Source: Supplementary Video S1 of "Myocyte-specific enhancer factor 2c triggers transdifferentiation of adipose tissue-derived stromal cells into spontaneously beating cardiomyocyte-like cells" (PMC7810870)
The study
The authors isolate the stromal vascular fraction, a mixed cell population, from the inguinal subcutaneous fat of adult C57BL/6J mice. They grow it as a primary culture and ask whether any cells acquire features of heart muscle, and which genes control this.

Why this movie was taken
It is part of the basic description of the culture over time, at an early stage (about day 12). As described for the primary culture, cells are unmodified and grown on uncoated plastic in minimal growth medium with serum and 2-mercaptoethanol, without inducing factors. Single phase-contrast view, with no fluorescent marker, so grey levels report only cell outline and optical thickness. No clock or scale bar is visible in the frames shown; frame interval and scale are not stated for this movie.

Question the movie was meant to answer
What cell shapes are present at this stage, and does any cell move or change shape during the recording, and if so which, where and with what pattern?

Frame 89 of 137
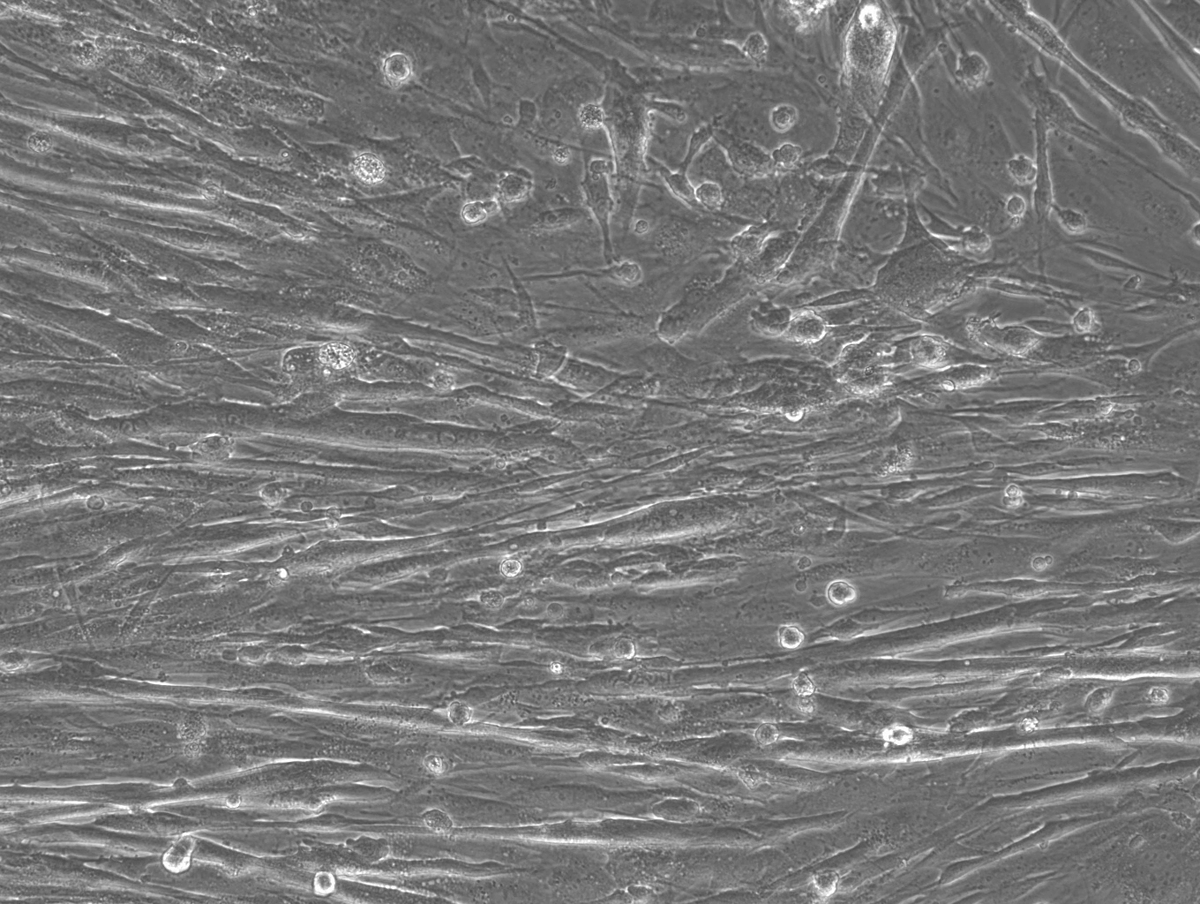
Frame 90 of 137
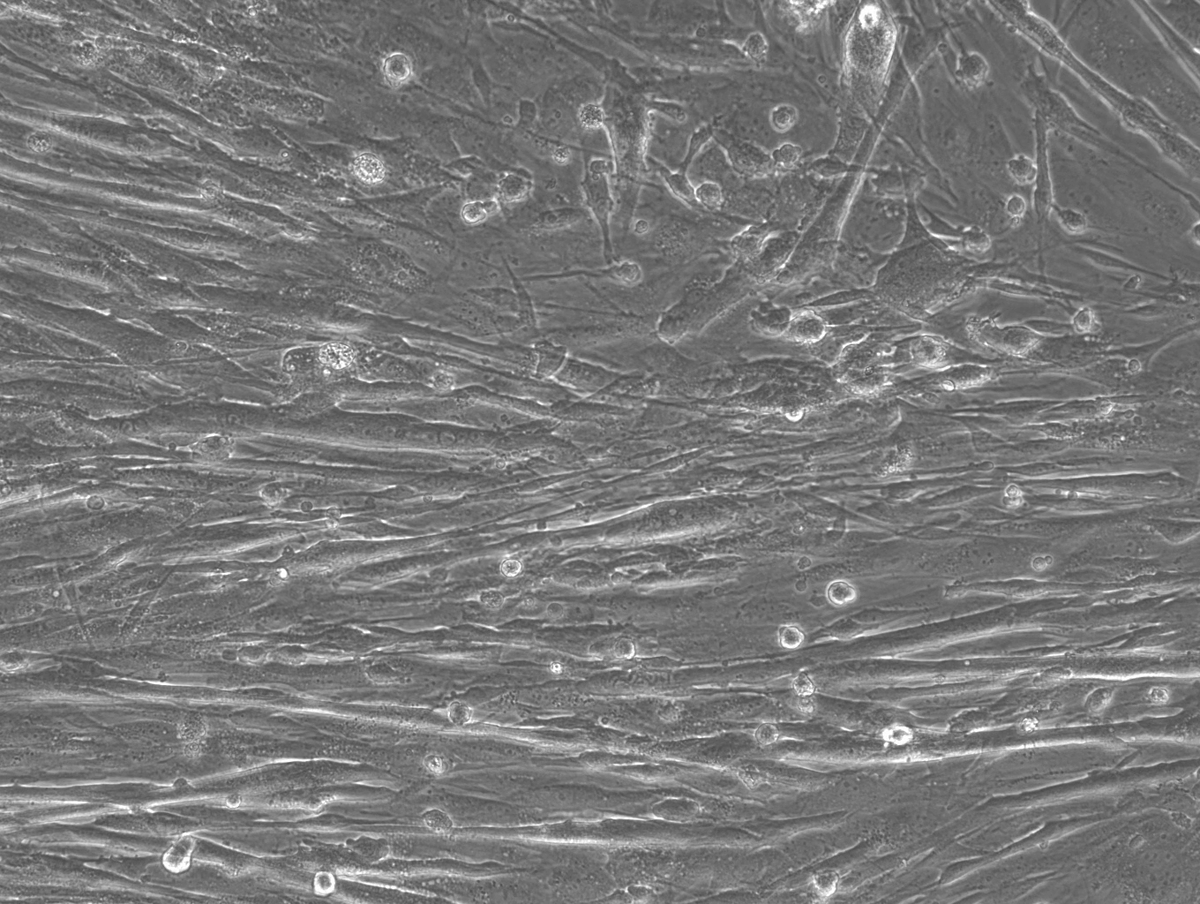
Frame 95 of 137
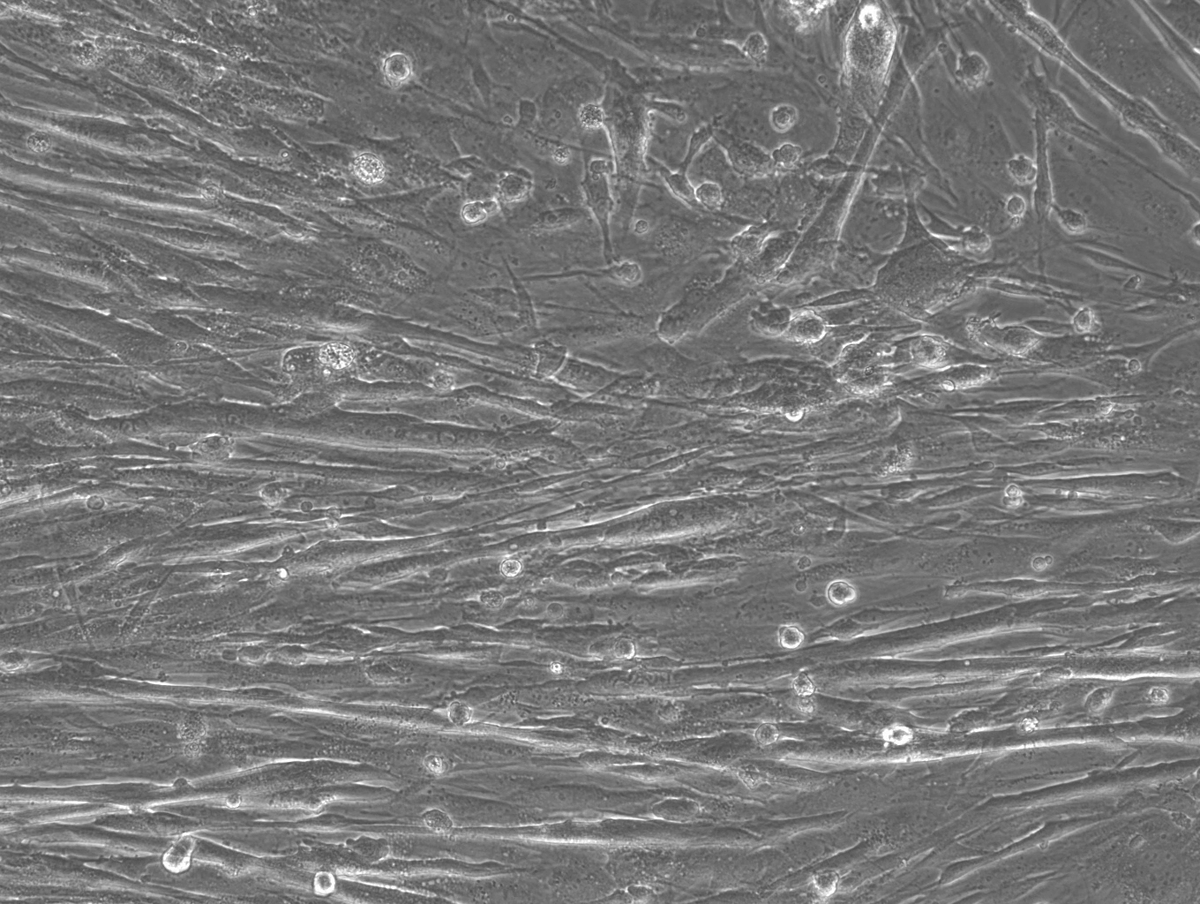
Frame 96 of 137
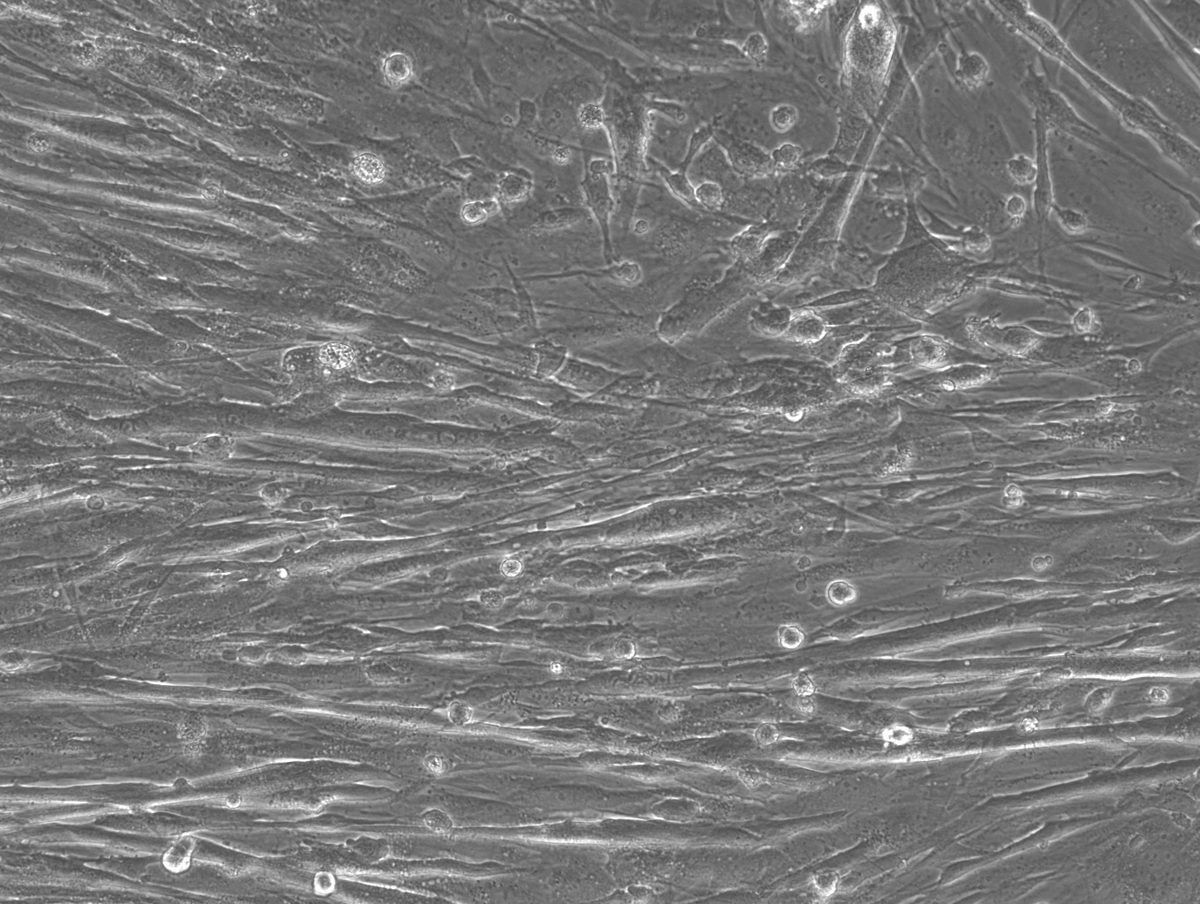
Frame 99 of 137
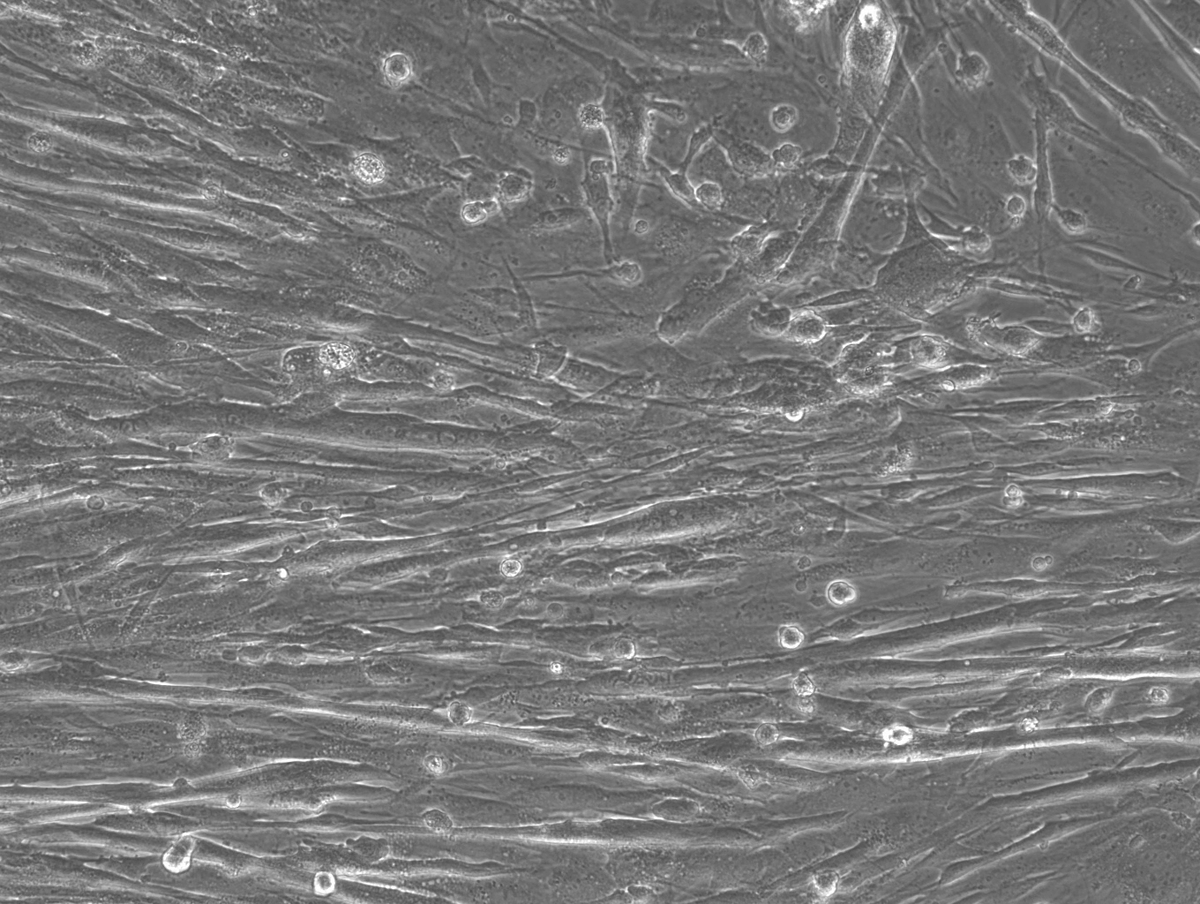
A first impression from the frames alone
One large, fast, fully reversible contraction in a bundle that is otherwise silent. Seen: the bundle is still until frame 88, moves sharply at 89-90, peaks near 91, has recovered more than three-quarters by 97, then creeps back. It does not fire again by frame 136. Its broken lower border is drawn smooth and later regains its segments and step. Known: cardiac-like cells in culture are usually described as repetitive, whereas isolated twitches are common in immature skeletal or smooth-muscle-like cells. Inference: this bundle may be a different contractile cell type, or the same type with very low excitability. An event this rare could be missed in short recordings, so the contractile fraction could be underestimated.

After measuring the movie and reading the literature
One lone twitch beside steadily beating fat-derived cells
In a 12-day culture of mouse fat cells, elongated cells at the edge of the field twitched together exactly once and relaxed while a neighbouring bundle kept beating, and a second field of the same study (day 14) also shows a lone twitch; what kind of muscle-like cell this is was not tested.

What is untested comes first. The cells in this movie carry no marker and no calcium dye, so neither their type nor the cause of the twitch can be read from it. A texture search for muscle striations gave no information.

What is seen is solid. In the day 12 field of Fig. 1a, a bundle at the left edge is still for 88 frames, moves about 4 px in three frames, peaks at frame 91, recovers 80% by 97 and 96% by 136, and does not fire again. Its broken border is smooth at the peak and broken again later. Eleven of eleven control blocks stay still, so the plate was not knocked.

The first reader's picture needs two changes. A second, lower band joins in the same frame. That band shortens inside the field, whereas the left bundle is drawn toward the frame edge, so part of its contractor may be out of view. A central bundle keeps beating about every 5.5 frames.

Does it recur? Three lone events were found, in two fields. In S7 (day 14), 44 of 46 single-peak blocks belong to one event, while 66 blocks fire repeatedly. In S8, the calcium movie of that field, 13 of 36 bright objects are active: 11 fire 3-10 times, and two, the ends of one spindle, fire once. S3 (day 20) beats regularly; S2 could not be scored.

Some measurements go against a simple reading. The S7 bundle that twitched once is silent in S8, so calcium does not confirm that twitch. The S8 spindle barely moved in S7 and may have been dragged. The automatic count in S1 also picks up 28 drifting or noisy blocks.

The best account is a rare active twitch of immature muscle-like spindles that are not coupled to the beating bundle. Whether they are skeletal-like or weakly excitable cardiac-like cells stays open. The paper leaves room for both: MyoD1 in most day 14 troponin-positive cells, and skeletal terms in its beating samples. Mixed cardiac and skeletal cells from this tissue are already reported (PMC4206990), and skeletal myotubes twitch spontaneously.

The paper plots repeating activity only and does not discuss lone events in the text read. What remains new is small: a lone twitch beside a beating bundle, in two fields. Whether such cells were counted as 'non-beating' on day 28 is untested. Long calcium recordings, then troponin T, fast myosin and myogenin staining of the same cells, would decide.

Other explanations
Stage knock, focus or encoding: about 1%. 11 of 11 controls still, opposite motion in neighbouring bands.
Passive pull from beyond the left edge: about 25% as the whole account of the left bundle, about 5% for all of the event, because the second band converges in the field.
Slow regular rhythm with a period longer than the recording: about 20%, not excluded; one event cannot give a rate. It would be refuted or shown only by a longer recording.
Different contractile type: possible, untested. For: on day 14, 81% of troponin-positive cells, mostly round, carry MyoD1; day 28 has a MyoD1-positive 'non-beating' cluster. Against treating it as shown: S8 active objects spread over 1 to 10 transients with no marker to divide them. The lone class is one spindle, so neither two classes nor a continuum is established.
Triggered by the beating bundle: no support; 16 detected beats precede the event without response. A small effect on the beating bundle cannot be excluded: one interval at the event is short (3.8 frames), and intervals after it vary more (SD 1.23 against 0.57), partly from one 8.6-frame interval at the end.

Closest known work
Nearest: PMC4206990 (opened, selected passages). Mouse adipose SVF clusters contain cardiac, skeletal and mixed cells; thick multinucleated tubes beat, partly in synchrony, and stop without external calcium. Same: source, heterogeneity, partial synchrony. Differs: semi-solid medium. Left as new: only a lone group twitch next to a steadily beating bundle, in 2 fields.
PMC5290532 (opened, selected passages): rat SVF beating cells on gelatin; states that a skeletal phenotype still needs inspection.
PMC4672046 (opened, selected passages): human stem-cell-derived skeletal myotubes contract and twitch spontaneously, so spontaneous activity does not mark a cell as cardiac.
PMC5760720 (not opened, abstract only): spontaneously contracting human myotubes.

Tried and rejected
Knock, focus, splice: rejected. First tracking script failed on a library argument, replaced. Cross-striations: uninformative. Rhythm change at the event: not claimed. S1/S2 mix-up: rejected by Fig. 1a. Automatic single-event block count in S1: not specific, 28 of 67 fall outside the event. S2: unscorable. My first draft said S8 neighbours fire 'about seven' times; the full count is 3-10 in 11 objects, and the claim of a continuum of firing rates was dropped. Eight searches of open-access titles and abstracts found no direct description of lone twitches in adipose cultures.

